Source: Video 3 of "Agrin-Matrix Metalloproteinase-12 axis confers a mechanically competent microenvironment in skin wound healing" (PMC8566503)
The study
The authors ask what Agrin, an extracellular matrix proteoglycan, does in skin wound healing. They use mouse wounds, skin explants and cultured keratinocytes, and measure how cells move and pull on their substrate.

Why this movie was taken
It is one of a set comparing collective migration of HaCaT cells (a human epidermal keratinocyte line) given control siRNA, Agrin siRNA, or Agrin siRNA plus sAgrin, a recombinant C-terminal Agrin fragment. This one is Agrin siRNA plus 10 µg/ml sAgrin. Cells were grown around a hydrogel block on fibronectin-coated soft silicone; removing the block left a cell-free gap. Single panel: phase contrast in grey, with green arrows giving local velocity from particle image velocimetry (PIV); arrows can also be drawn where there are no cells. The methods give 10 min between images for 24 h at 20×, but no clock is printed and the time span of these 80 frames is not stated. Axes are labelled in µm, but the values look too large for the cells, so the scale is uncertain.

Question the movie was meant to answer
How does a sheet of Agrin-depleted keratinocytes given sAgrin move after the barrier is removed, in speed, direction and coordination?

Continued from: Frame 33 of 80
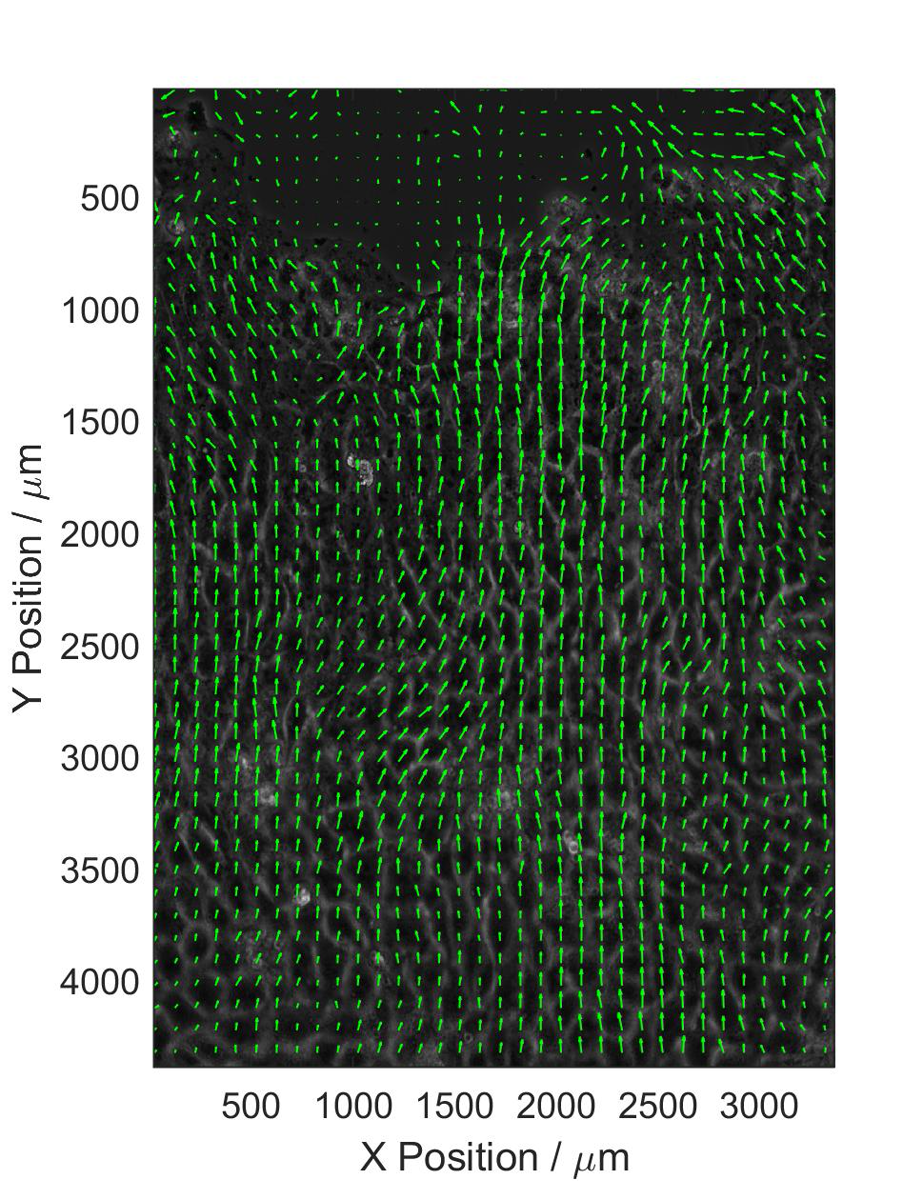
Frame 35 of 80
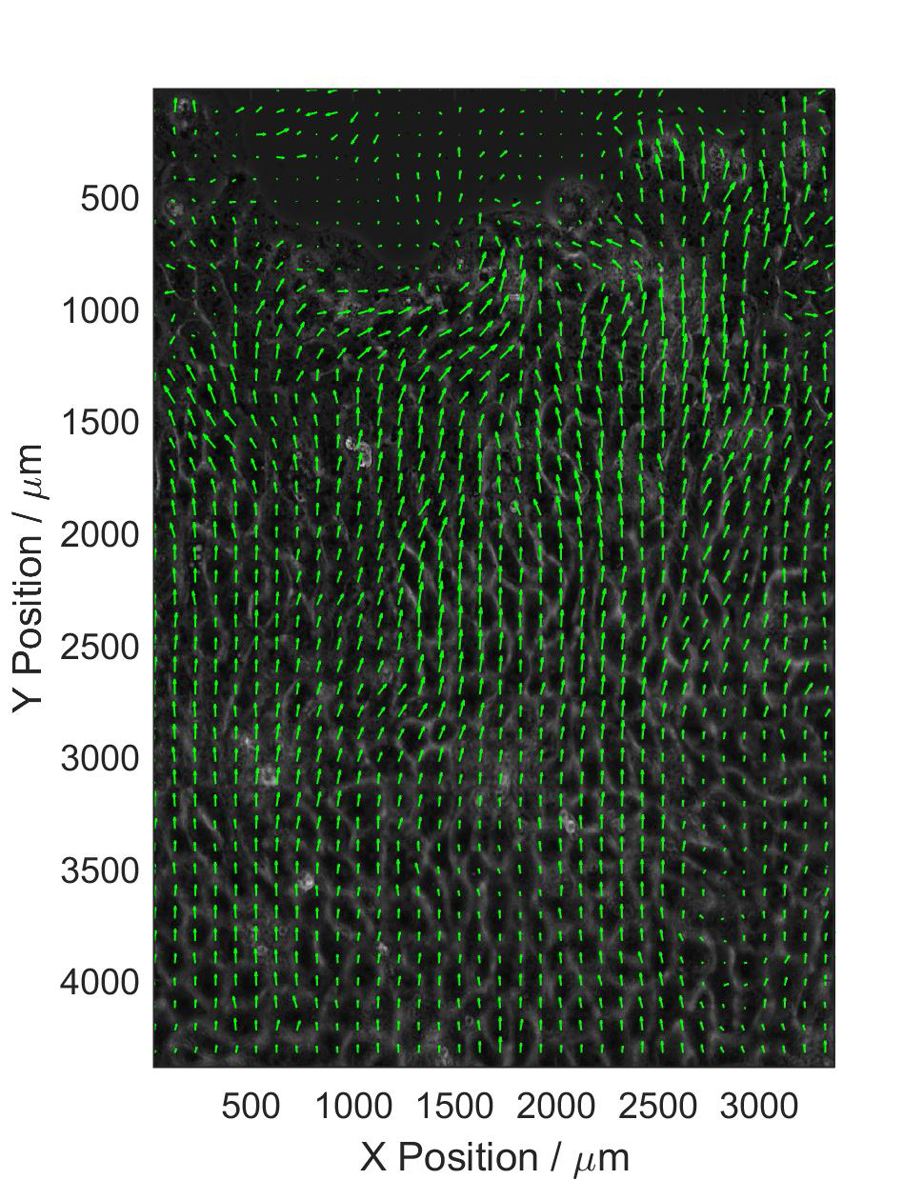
The right flank of the sheet regains a straight forward stream, ending its tilt toward the centre. The phase-bright bodies carried at its front advance clearly farther than deep refractile cells, so this flank is stretching again. Behind it, a strip of deep-right tissue slows to about half the pace of the neighbouring centre, and the strong central stream weakens at the rear. Movement is therefore passed back unevenly, perhaps because cells in front spread before pulling on those behind.

At the lagging hollow between the left flank and the centre, front rows abruptly turn almost sideways toward the central bulge, while cells a few rows behind point forward. The cell texture itself shifts that way, about as far sideways as forward or farther, so the turn is real. Junctional pull from the advancing bulge probably bends the path of these cells.

The central front now pushes the rounded body ahead of it, forward and sideways toward the right flank, instead of passing over it. Velocities among crowded cells beside it flip direction, and short, mixed vectors return at the left edge, so coordination remains patchy at the margin.

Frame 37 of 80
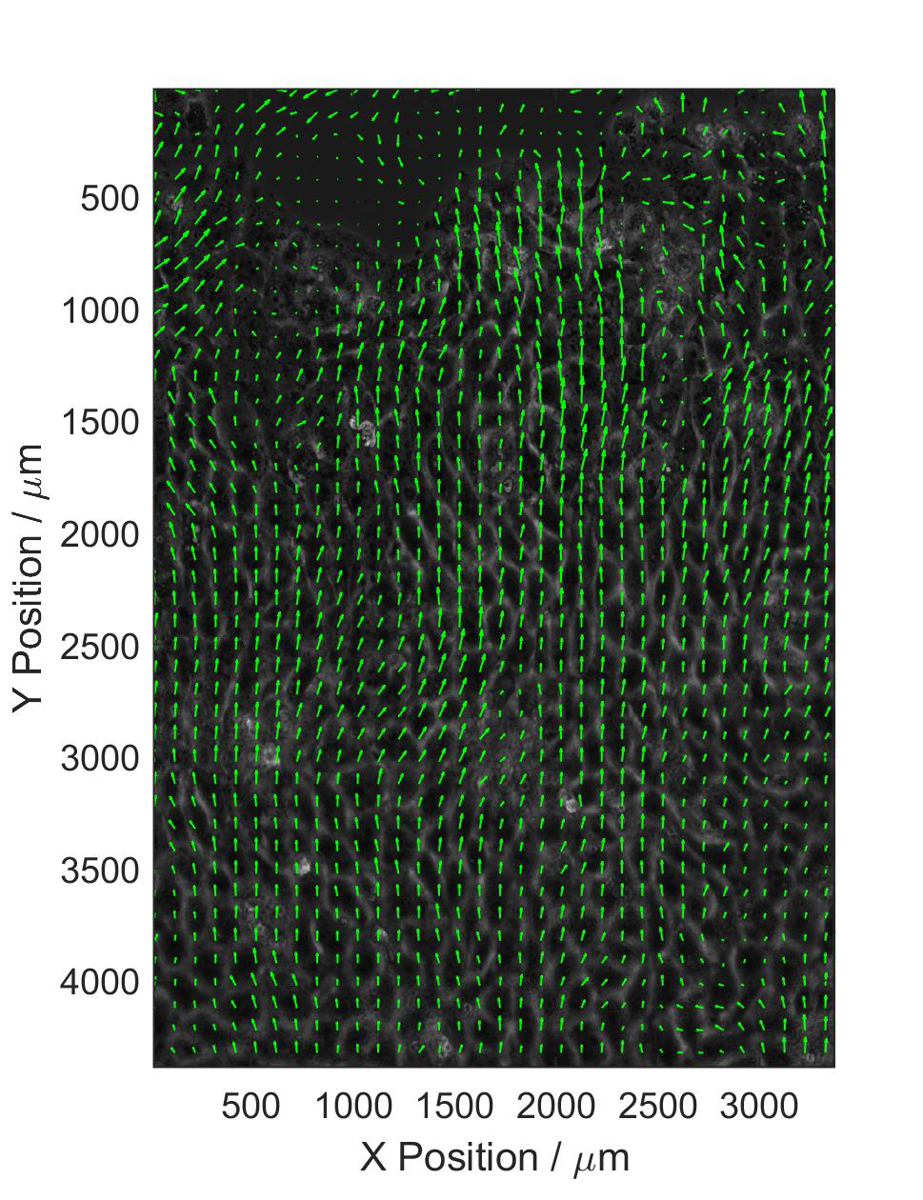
The central bulge of the sheet now surges into the gap as a strong forward stream and takes in the rounded body at its tip. Its margin moves about twice as far as refractile cells farther back, which all advance by similar amounts. The centre, which often translated as a unit, is therefore stretching near its front, probably as border cells spread and pull on rows behind. Front cells first swung obliquely toward the hollow, while rows there still pointed toward the bulge, then straightened. This convergence fits neighbours coupled by junctions and repolarising toward open space.

Crowded cells in the hollow gain little ground, so it deepens beside the bulge. Between bulge and right flank, and on the flank itself, vectors turn short or sideways, yet cell outlines just behind both margins move forward at least as fast as the bulge. PIV has probably lost these thin, fast cells, so the short vectors are not evidence of stalling or shear. The left edge shows strong oblique flow toward the gap's centre, but a landmark there barely moves, leaving that turn uncertain. Deep-right tissue remains slow and locally disordered.

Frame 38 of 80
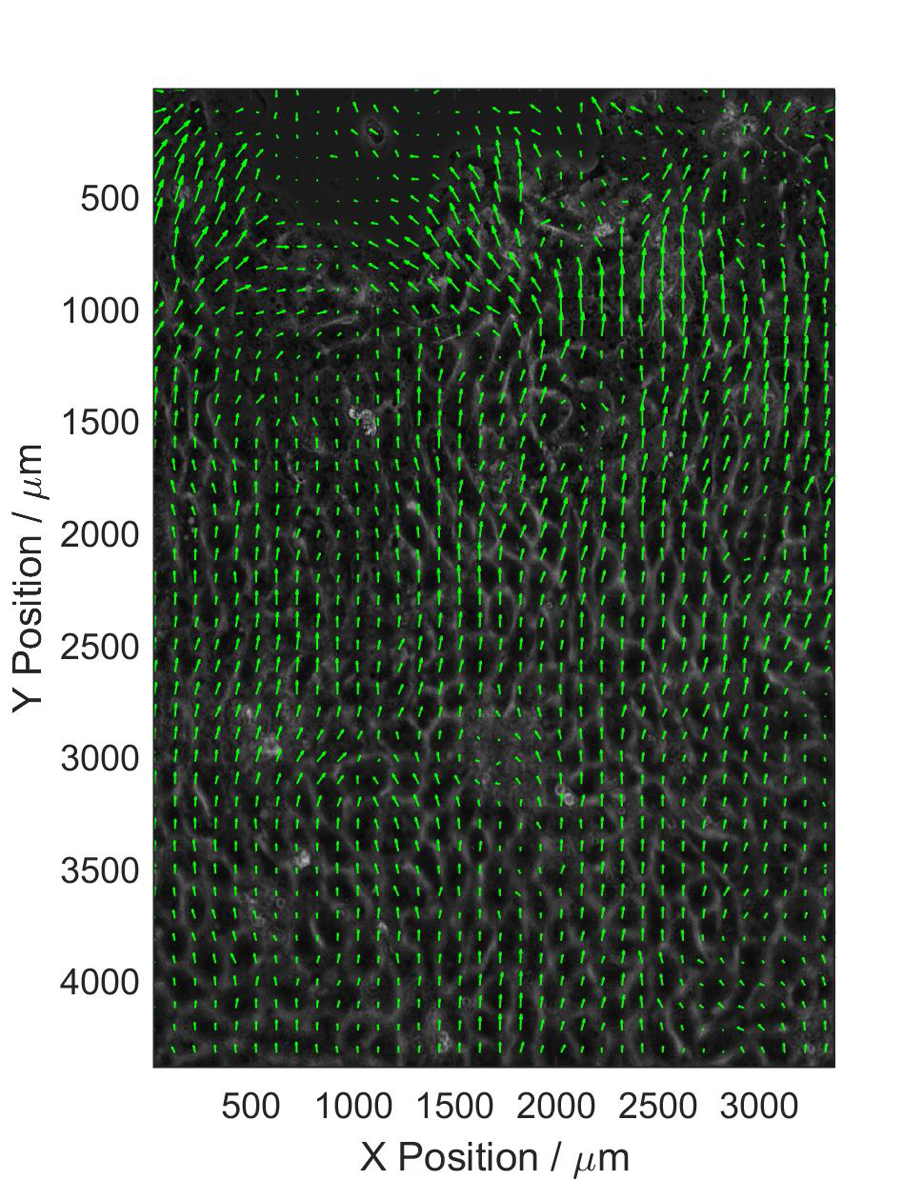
The leading part of the central bulge is now fanning out as well as advancing. Vectors on its hollow-facing side swing from straight ahead to strongly oblique, and those among the crowded cells at the hollow's rim become nearly sideways. The bulge edge extends a little that way while the hollow's own margin hardly gains, so the spread is probably real but smaller than PIV implies. Cells at a curved border may be polarising outward toward nearby open space.

Vectors between bulge and right flank now show a strong forward stream, in line with the outlines there, which were already moving forward, and that flank's rear vectors straighten too. A new slow, disordered patch appears behind the bulge, among broad cells with rounded outlines. A refractile cell ahead of it still advances about twice as far as deep ones, despite short vectors around it, so stretching near the front continues. Deep-right tissue remains slow.

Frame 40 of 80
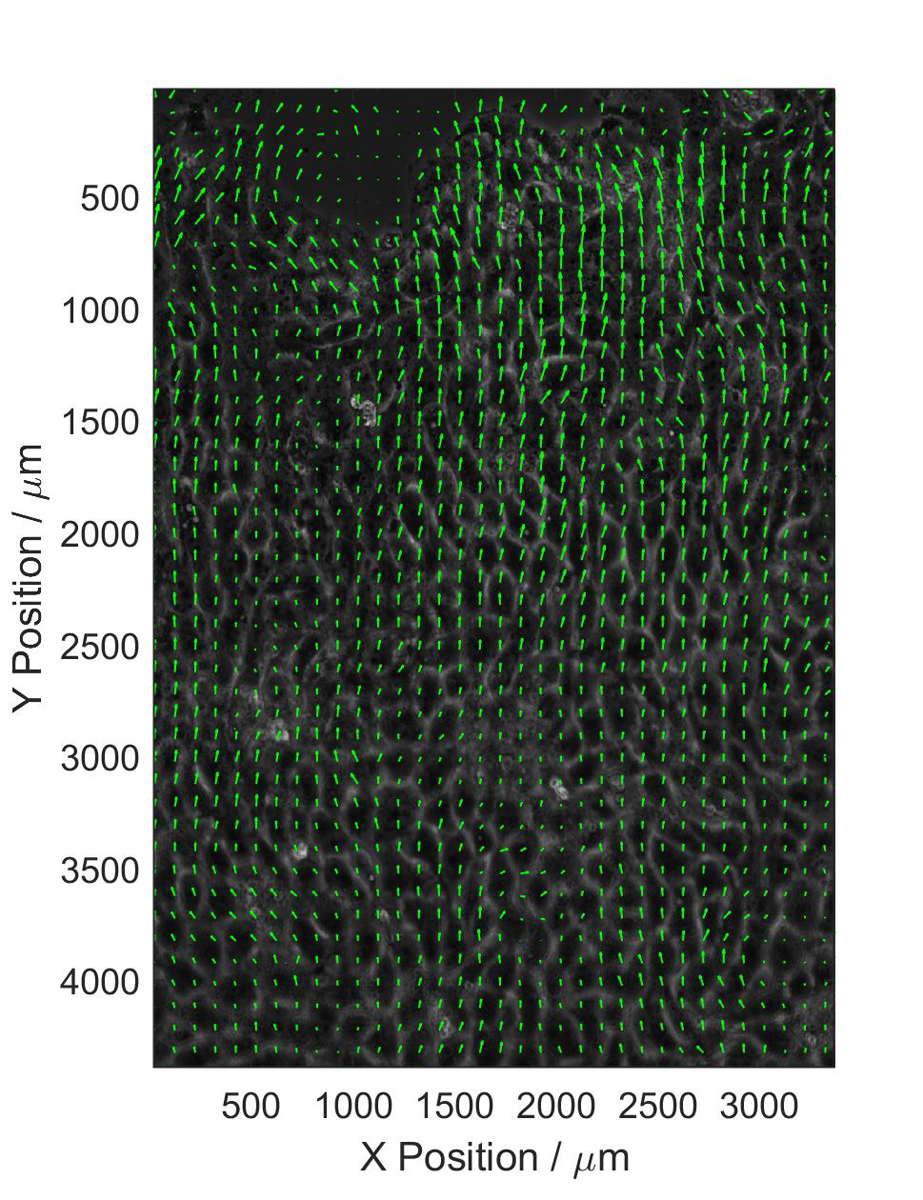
The front of the sheet is reorganising as the central bulge and right flank close the indentation between them and advance as one broad, nearly parallel stream. Cells on the bulge's hollow-facing side, which had fanned out, soon point forward again, so that outward turn was brief. Neighbours probably realigned through junctions once both streams pulled the same way. A phase-bright cell near this front moves about four times as far as refractile cells in the rear, with intermediate travel between them, so the tissue is stretching strongly along the migration axis.

The slow patch behind the bulge has mostly recovered, but weaker, tilted flow persists farther right, and deep-left cells turn oblique and slow. Pull from the front is therefore still shared unevenly.

The hollow's crowded floor gains only a little and lags further. A rounded body now at its rim has probably drifted there from the open gap, so its arrival is not migration.

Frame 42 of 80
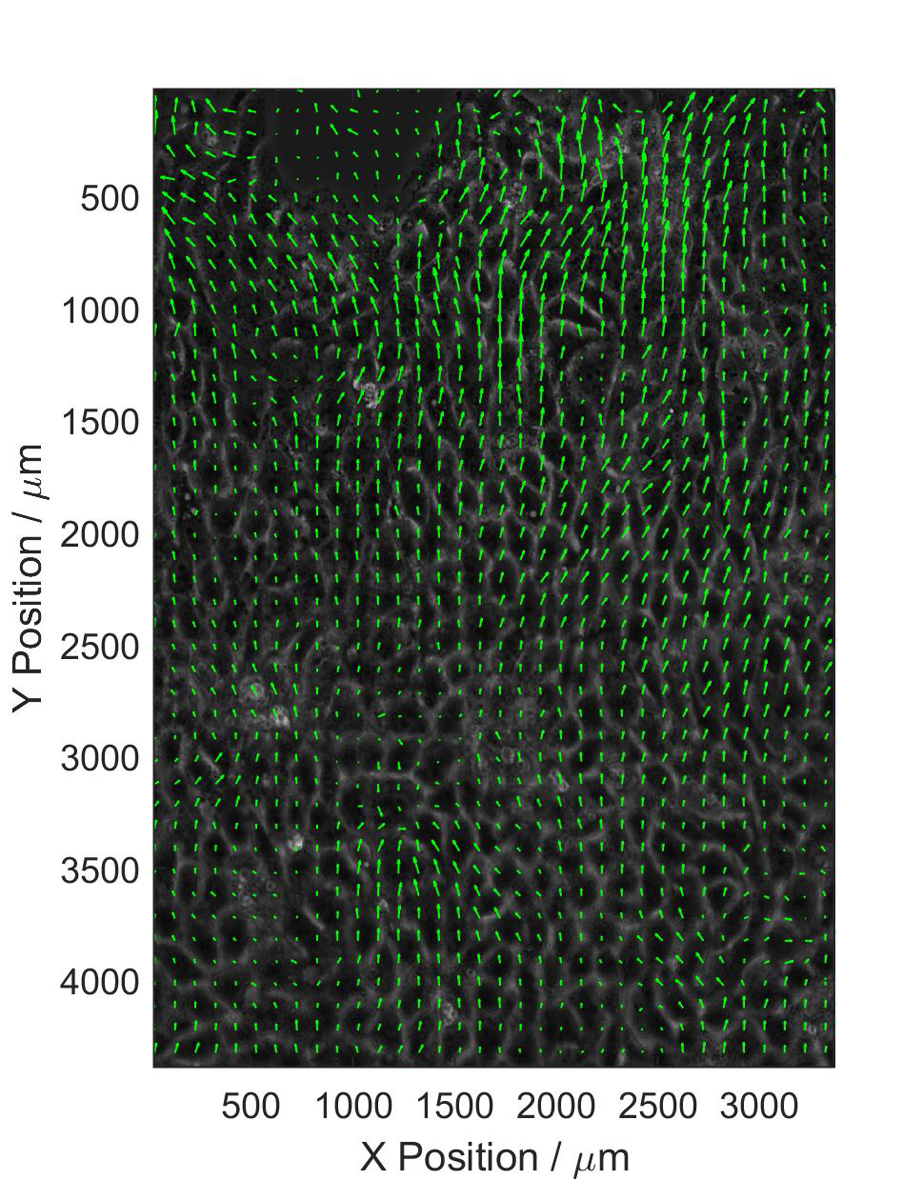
The lagging hollow is now being carried forward: its floor advances about as far as the refractile cell behind it, and the rounded body at its rim moves with it. Rows there turn from slow, almost sideways flow to stronger, diagonal forward flow, so these crowded cells have probably regained polarity toward open space.

The single broad stream has split, however. Cells across the bulge and right flank tilt away from the hollow, whereas those in the hollow and left flank tilt the opposite way. Tissue between may be drawn apart sideways, though the left flank's abrupt reversal is uncertain because its margin gains no clear ground in that direction.

Behind the bulge, a fast column borders a nearly still patch around a broad, round cell. The bright-edged cell bordering it has nonetheless advanced clearly farther than deep refractile cells, so PIV probably misses motion where cells change shape. Stretch toward the front is weaker than before, while deep flow remains patchy, with a brief forward surge beneath slow cells.

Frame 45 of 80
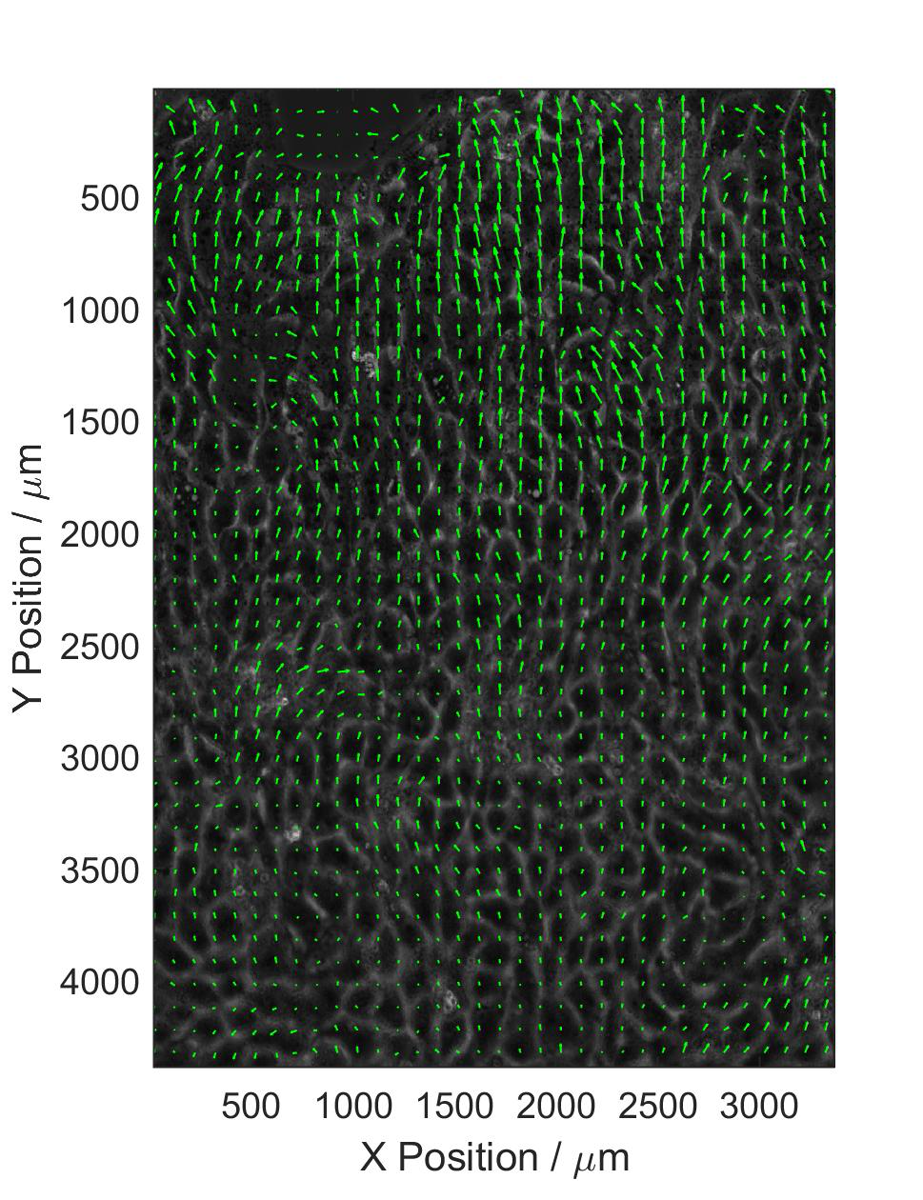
The sheet has rejoined its split front, and the hollow is closing from its floor and from its bulge side. Cells across the bulge stop veering away from the hollow, swing strongly toward it, then settle into a broad, nearly straight forward stream shared with the hollow's rows. No break opened between them, so the earlier divergence was transient and junctions probably held while neighbours realigned. The bulge's edge shifts into the hollow at least as far as the floor rises, partly because its slanting margin moves forward and partly because cells there flow sideways toward the open space.

The tissue is stretching strongly again. The refractile cell behind the hollow travels about three times as far as the deepest left landmark, and the bright-edged cell behind the bulge even farther, while the rear's forward surge fades. Front cells therefore probably spread and pull faster than followers are recruited.

The nearly still patch around the broad cell now flows obliquely toward the hollow. Left-flank vectors turn from outward to inward without matching margin movement, and tissue behind them is slow and disordered. With most of the bulge's edge leaving the field, its further advance cannot be measured.

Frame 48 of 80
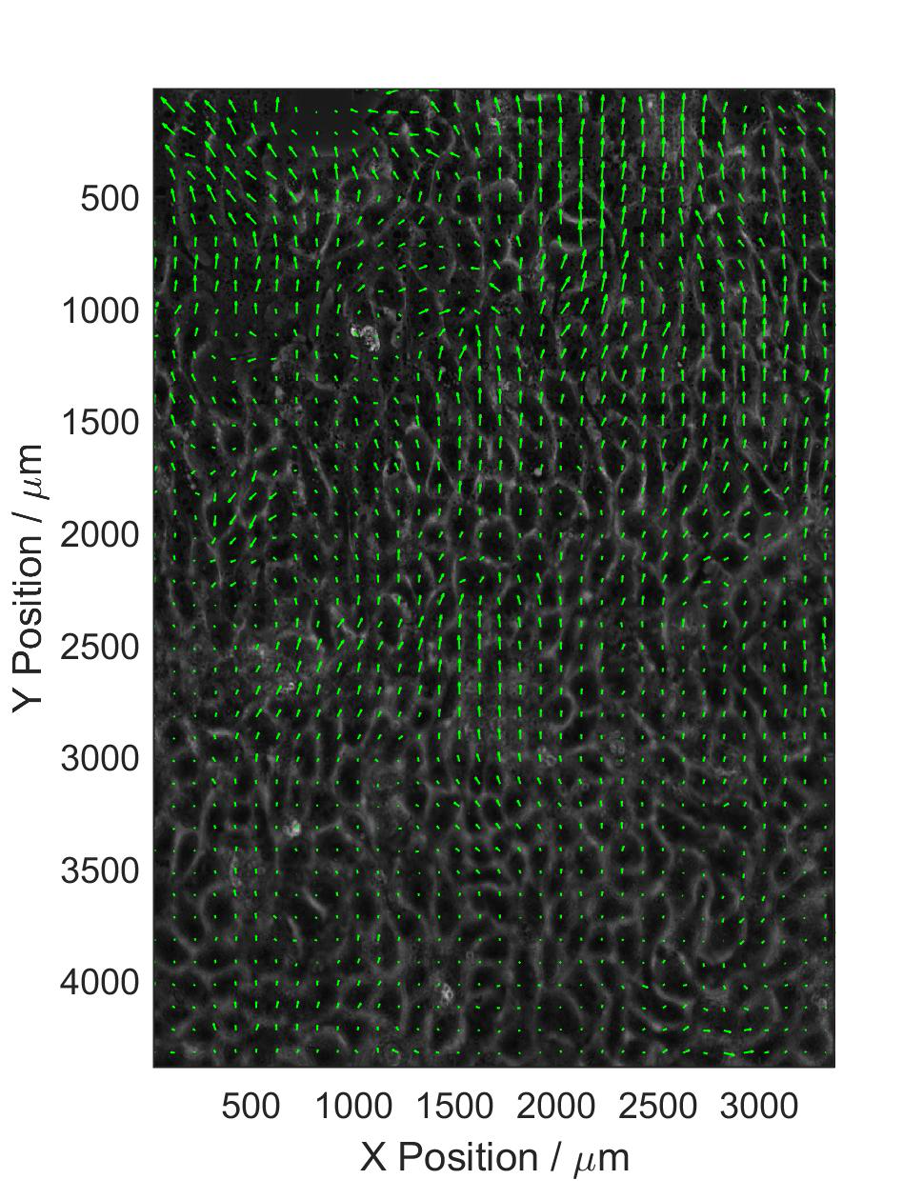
The sheet is closing the hollow from both its floor and its bulge side. Cells on the bulge's flank first flow away from the hollow, then straighten, then turn almost sideways into it, and newly occupied ground at the rim supports that turn. Border cells there probably repolarise toward the open space beside them.

This filling costs local order. Just behind the rim, straight forward flow gives way to short, sideways vectors among broad, round cells, perhaps because converging neighbours crowd. Next to it, a narrow forward stream stays fast around the bright-edged cell.

Stretch remains graded: that cell advances the most, the refractile cell behind the hollow about half to two-thirds as far, and deep-rear cells barely move. Only a mid-depth central strand still flows forward clearly, so pull is reaching the rear weakly. Left-flank vectors swing outward again without a matching landmark, so this is uncertain.

